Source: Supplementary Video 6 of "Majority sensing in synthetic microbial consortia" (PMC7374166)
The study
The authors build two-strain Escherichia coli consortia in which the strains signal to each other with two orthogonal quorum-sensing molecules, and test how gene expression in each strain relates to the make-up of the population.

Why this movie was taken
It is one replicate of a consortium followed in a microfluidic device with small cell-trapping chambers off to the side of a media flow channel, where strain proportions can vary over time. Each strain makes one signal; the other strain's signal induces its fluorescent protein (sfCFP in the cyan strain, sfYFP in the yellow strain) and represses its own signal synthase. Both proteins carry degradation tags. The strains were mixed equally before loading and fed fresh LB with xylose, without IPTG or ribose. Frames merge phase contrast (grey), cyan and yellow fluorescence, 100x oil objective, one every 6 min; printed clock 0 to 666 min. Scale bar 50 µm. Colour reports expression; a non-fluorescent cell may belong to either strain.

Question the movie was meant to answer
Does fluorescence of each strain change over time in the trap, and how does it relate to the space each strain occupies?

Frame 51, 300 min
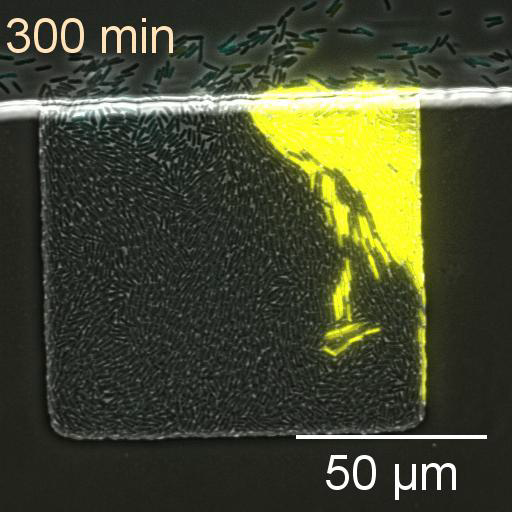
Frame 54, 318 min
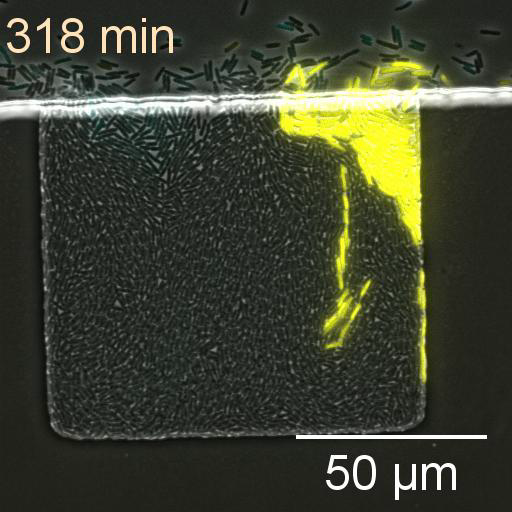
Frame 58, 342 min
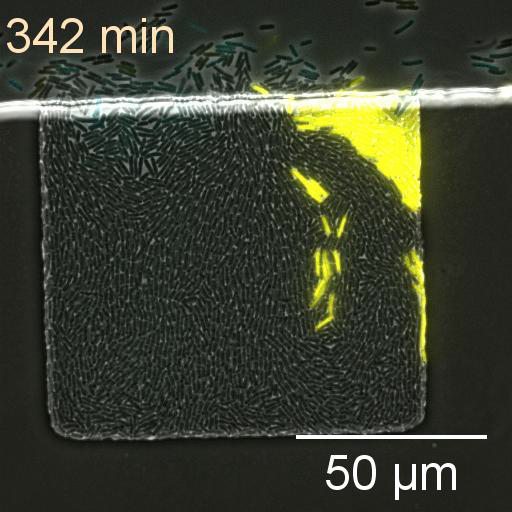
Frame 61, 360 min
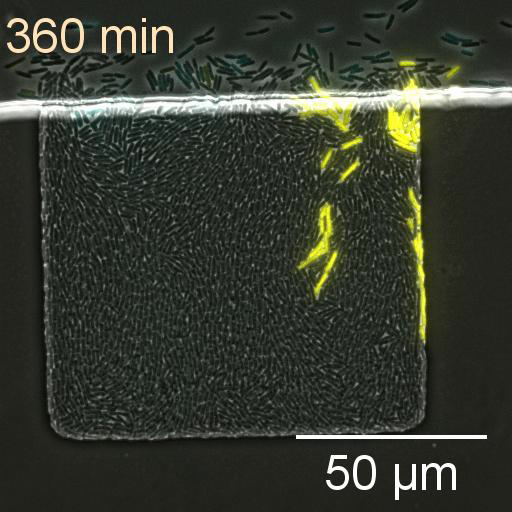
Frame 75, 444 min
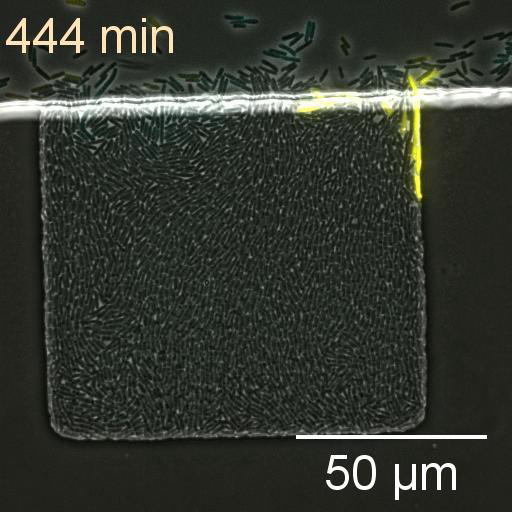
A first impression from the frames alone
A faint, fixed sfCFP zone appears at the mouth far from the partner, then disappears. Frames: a weak sfCFP zone spreads from about 288 min, is largest around 370-420 min when the yellow strain is nearly gone, and fades by about 582 min. Earlier traces come at 186 min and from 228 min. It stays in place although cells continually flow out, so newly arriving cells must switch on there. Expelled yellow-strain cells trail past the far side wall, which suggests that channel flow meets this zone first. Inference: signal from upstream traps could enter on this side, coupling traps through the channel. Basal expression from better nutrient access at the mouth is an alternative, but it does not obviously explain the confinement to one side or the late fading.

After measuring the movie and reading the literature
Faint cyan patch at one trap mouth
In one movie, a very faint cyan glow, about 2% of the early bright level, appears in bacteria at one half of a growth chamber's opening and fades hours later; its cause, including signal from neighbouring chambers, is untested.

The cause of this zone cannot be tested here: no upstream trap was imaged, and no reversed-flow or in-device monoculture movie exists. The one geometric check available went against imported signal.

The zone itself is real. In Supplementary Video 6 the cyan strain is dark inside the trap, as expected for a majority in the minority-wins circuit. Yet cells at the left half of the mouth carry weak sfCFP from about 290 min, peaking at 372 min and nearly gone by 600 min. The peak excess is 2.4 display units against 0.25 +/- 0.20 at the end; the mean is about 2% of the early bright level. From 408 to 570 min the left mouth is 1.51 and the right mouth -0.15, though both then hold mainly cyan strain.

The description needs amending. The zone drifts about 14 um towards the centre. Cells in the channel above it are faintly cyan from 96 min, well before it, and fade on a similar schedule. A streak elsewhere moves about 1.1 um/min, so cells in the zone should be replaced in about a quarter hour, but matching inside the zone failed.

It recurs in 1 of 3 other minority-wins movies. Video 7 has a zone of 1.5-2 units; Videos 8 and 2 show no clear late one. In Video 6 flow meets the zone first. In Video 7 it lies right of centre, which is downstream if flow runs rightward, as the yellow plume suggests; an edge count could not confirm that direction. So the upstream position holds in 1 of 2 movies. Cells arriving from upstream were 0% cyan, in small samples. In favour of imported signal, lactonase would confine it to a fringe, and ON yellow cells arrive from upstream as the zone wanes.

A plainer account is weak basal expression made visible in large, loose mouth cells. The authors' monoculture control retains about 6% of induced cyan. Against it, such cells persist after 600 min without cyan in both movies, and my texture measure did not separate them. A shared late decline in channel cyan may contribute.

The paper does not report the zone; Supplementary Fig. 9 plots flat whole-trap cyan. The nearest other paper opened, PMC7228966, couples chambers by designed diffusion. I rate basal expression 45%, imported signal 25%, interest low.

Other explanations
1. C4-HSL imported from upstream traps (first reader), about 25%. Against, first: of 2 movies with a zone, only V6 has it on the upstream half; in V7 it is in the third quarter, downstream if flow is left to right (read from the rightward spread of the yellow plume in the channel kymograph; the beyond-edge count in V7 was 0 on both sides, so direction there is less certain). Cells arriving from upstream in V6 were 0% cyan in every bin (5-22 cells per bin; strain unknown, coarse chroma). Upstream traps were not imaged. Channel dilution is unmeasured. For: in V6 yellow cells trail right (up to 53% beyond the right edge, 0% beyond the left until after 400 min), so flow meets the zone first; the local yellow block is ON and should have RhlI repressed; AiiA would confine imported signal to a fringe; ON yellow cells, expected to make little C4-HSL, appear on the left from about 430-560 min as the zone wanes. But they also appear, at 29%, at 612 min, after it.
2. Slow device-wide change in medium, growth state or CFP exposure, accounting for the fading, about 15%. For: channel cyan falls towards zero over about 480-580 min in V6, V7 and V8. Against: does not create a one-sided zone; V7 is uneven (0.3 at 528, 1.4 at 576 min), V8 late values are contaminated by yellow, and whether the traps ran together is unknown.
3. This trap's own yellow cells, about 8%. Against: the zone is on the far side and brightest when they are nearly gone. For: they are the only imaged source.
4. Image artefact, about 5%. Against: the right mouth beneath the same bright edge stays at baseline, and edge position and background are stable.

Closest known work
PMC7374166 (source, opened): same strains and movie, whole-trap averages only. Nearest other paper opened: PMC7228966 (passages): AHL from sender E. coli diffuses through designed channels to separate receiver chambers, with distance shaping expression. Same: signal from another chamber can induce a receiver. Differs: no flow past an open mouth, no unplanned coupling. Abstracts only: PMC6123784 (populations coupled by quorum sensing through a filter), PMC7500354 (model of signal advection between aggregates). The authors' device paper (their ref. 38) was not found or opened. What is left as new is only the description of a faint one-sided mouth zone in V6 and a similar one in V7, cause unknown.

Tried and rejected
Patch matching inside the mouth zone for residence time: failed (8% above null). Texture scale as a proxy for loose packing: no difference, which goes against the cell-state account or the measure. Majority-wins movies as a contrast: end-frame colour baselines unsuitable (-101 and 41). V7 peak of 4.4 units at 264 min: not used, because yellow cells pull its interior reference negative then. V7 mouth values of 4-5 units before 200 min: not used, as leftover initial cyan. V8 mouth values after about 470 min: contaminated by yellow. Single-cell colour upstream: few cells, weak evidence. Correlation with upstream traps: impossible, not imaged.

